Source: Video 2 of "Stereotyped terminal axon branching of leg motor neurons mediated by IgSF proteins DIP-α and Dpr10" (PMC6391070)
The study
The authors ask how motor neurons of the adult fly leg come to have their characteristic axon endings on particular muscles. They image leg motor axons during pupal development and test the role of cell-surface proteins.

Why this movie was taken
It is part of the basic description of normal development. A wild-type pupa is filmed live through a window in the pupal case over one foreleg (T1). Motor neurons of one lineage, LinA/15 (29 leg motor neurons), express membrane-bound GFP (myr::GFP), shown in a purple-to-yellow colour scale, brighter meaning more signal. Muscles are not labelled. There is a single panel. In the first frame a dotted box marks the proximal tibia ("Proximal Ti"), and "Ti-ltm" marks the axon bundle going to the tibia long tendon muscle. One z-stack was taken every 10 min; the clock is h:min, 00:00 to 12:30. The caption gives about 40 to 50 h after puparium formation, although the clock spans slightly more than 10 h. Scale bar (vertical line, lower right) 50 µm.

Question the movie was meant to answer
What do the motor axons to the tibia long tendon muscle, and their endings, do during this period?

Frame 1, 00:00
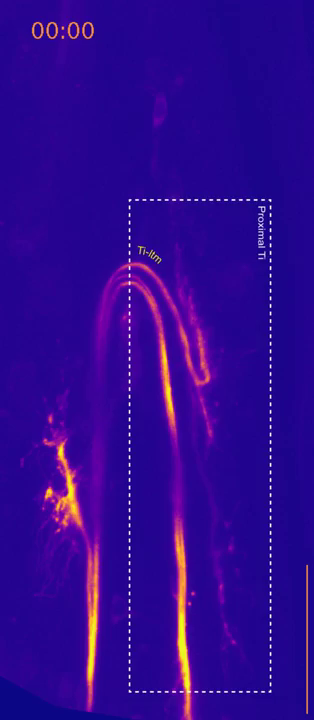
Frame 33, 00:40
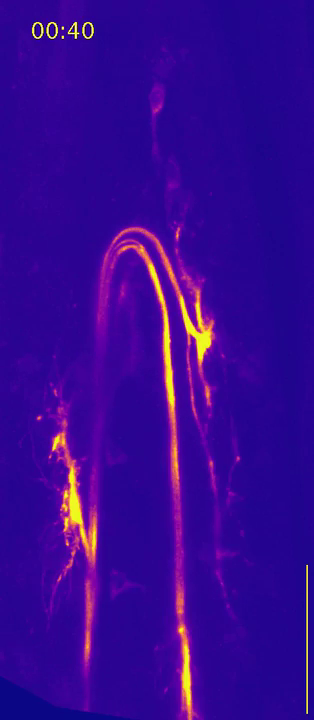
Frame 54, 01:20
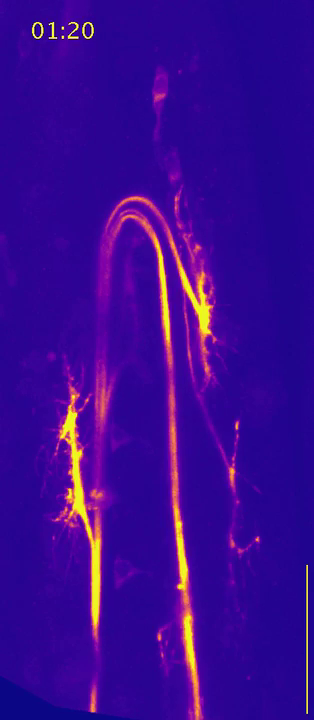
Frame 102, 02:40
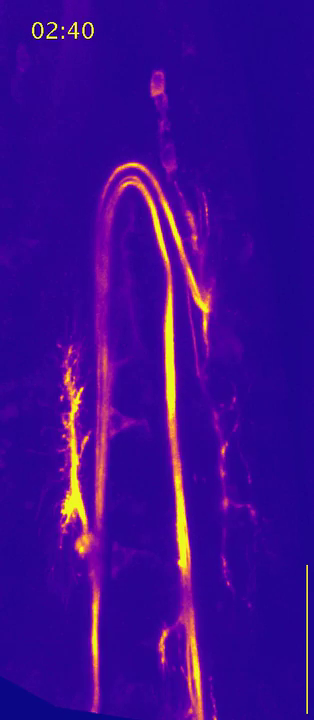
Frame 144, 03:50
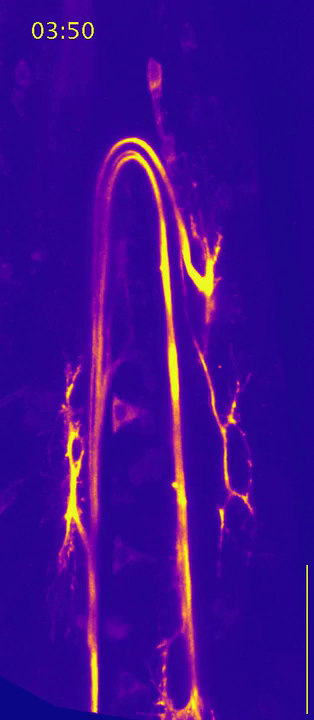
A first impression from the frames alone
The nerve arc outruns its surroundings, so the axons must lengthen or slide, not only ride on the tissue. Seen: the arc advances about 80 µm and the Ti-ltm turn about 63 µm. Labelled cells between the nerves and beside the joint move only about 20-30 µm the same way, and the femoral arbor stays roughly in place. The arc draws level with, then passes, cells that lay well ahead of it at 00:00. Tissue drift measured from those cells therefore explains only a minority of the motion, which qualifies my summary. Movement slows sharply after 09:00. Inference: both limbs of the nerve are extended between their arbors and the joint, by stretch-driven axon growth or by slack axon feeding in, with no obvious thinning. GFP build-up makes thinning hard to judge.

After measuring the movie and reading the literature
Leg nerve bend outruns tracked cells nearby
As a fly leg forms in the pupa, the hairpin bend of its motor nerve advances toward the knee tip more than twice as far as the labelled cells tracked around it, so in flat projection the nerve gains length and is not simply carried along with those cells.

No depth, muscle or joint label exists in this movie and no fixed mark lies on the axons, so the mechanism could not be tested. What can be measured supports the first reader's observation.

The foreleg motor nerve runs up the femur, makes a hairpin at the knee and descends into the tibia. Over 12.5 h its bend advances 81 µm, quickly at first and almost stopping after 09:00. All 7 usable cell tracks lag behind it: after 02:00 the bend moves 53 µm, six cells move 6-23 µm the same way and one moves 6 µm the opposite way. Three of three cells that began ahead of the bend end behind it, the nearest by only 4 µm. Shared drift explains about a third of the motion.

Uneven stretching of the leg accounts for some more. Between 02:00 and 12:30 distances between cells change by 0% near the knee and by 14-16% farther down, 6% overall. The nerve from the bend to two tibial branch landmarks gains 29% and 30%, in this one movie and with nodes read by eye. Both landmarks move toward the knee, so they do not create the gain. The femoral branch exit moves away from the knee and is not used.

The lag repeats in the two other movies where it can be measured. In Video 1 the bend moves at least 41 µm while 5 of 5 cells move 8-15 µm. In the DIP-α mutant Video 3 it moves about 110 µm while 6 of 6 tissue sites move 23-48 µm, three of them tracked with some weak correlations. Videos 4 and 5 lose the bend.

My reading is that the hairpin is drawn through the leg interior toward the knee tip as the joint forms, probably by unlabelled inner tissue, and that its limbs lengthen. The tracked cells may be surface epidermis, in which case deep tissue could still move with the nerve. Flattening of a tilted hairpin could mimic part of the gain. Stretch, local growth and sliding are not separated; beads on the nerve outrun the bend and differ in speed, so they are not fixed marks.

The source paper already says that axons elongate and the bundle lengthens during extension, and its drawings place the bend near the knee tip by 45 h. The nearest other result, zebrafish olfactory axons lengthened by tissue displacement, makes the principle known. What remains new is the measured mismatch between nerve and neighbouring tissue, of modest interest.

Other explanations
(1) Shared drift or uniform extension of the leg carries everything: excluded as the whole cause; it supplies about 25-32 of 81 µm and one cell moves oppositely. Less than 5%.
(2) Layer effect: tracked cells are surface epidermis (shape and spacing suggest bristle cells, inference) and the deep joint fold moves the full distance with the nerve. About 55%; overlaps with my best reading, since it removes 'outruns its surroundings' but still needs longer nerve limbs. Not testable here.
(3) Projection: a tilted hairpin flattens and little real length is gained. A 29% gain needs about 39 degrees of starting tilt; the femoral limb near the knee is dim early, which fits greater depth. About 20% as main cause of the length gain. Not testable here.
(4) Branch exits unzip along the nerve, so landmarks shift. Clearly happens on the femoral side, which I discard. Both tibial landmarks move toward the knee, which reduces rather than makes the gain. About 15%.
(5) Sliding of axon from elsewhere against local growth: undecided. The available marks failed: beads on the tibial nerve move toward the knee at about 0.34 µm/min against 0.12 for the arc (about 02:50-05:10), and at least two differ in speed.

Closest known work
Nearest, opened: PMC6391070 (source) states bundle and axon lengthening during extension and draws the bend nearer the knee later. Left as new: the measured lag of neighbouring cells and of tissue strain behind the nerve. 
PMC5561127 (opened, passages): zebrafish olfactory axons lengthen as cell bodies move passively away from anchored tips, with motion that does not follow skin or brain tissue; same principle, but no hairpin nerve between two sets of arbors. 
PMC6035286 (opened, passages): fly leg elongation by matrix remodelling at 4-7 h; earlier stage, no nerve passages returned. 
PMC4547500 and PMC7780124 (abstracts only): stretch growth of spanning axons is an established idea. PMC6451353 (abstract only): long tendons form at fly leg joints.

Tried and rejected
Beads as marks for stretch against sliding: they outrun the arc and differ in speed. Nerve width for thinning: confounded by brightening. Femoral exit as an anchor: it moves along the nerve. Automated Video 3 apex failed, so kymograph and maps were read. First automated main-movie apex was captured by the top cell and redone. Tracks R210 in the main movie and l1 in Video 1 dropped as unreliable. My first draft gave 50 µm for the Video 1 arc over a longer interval than the cells; the matched figure is 41 µm.

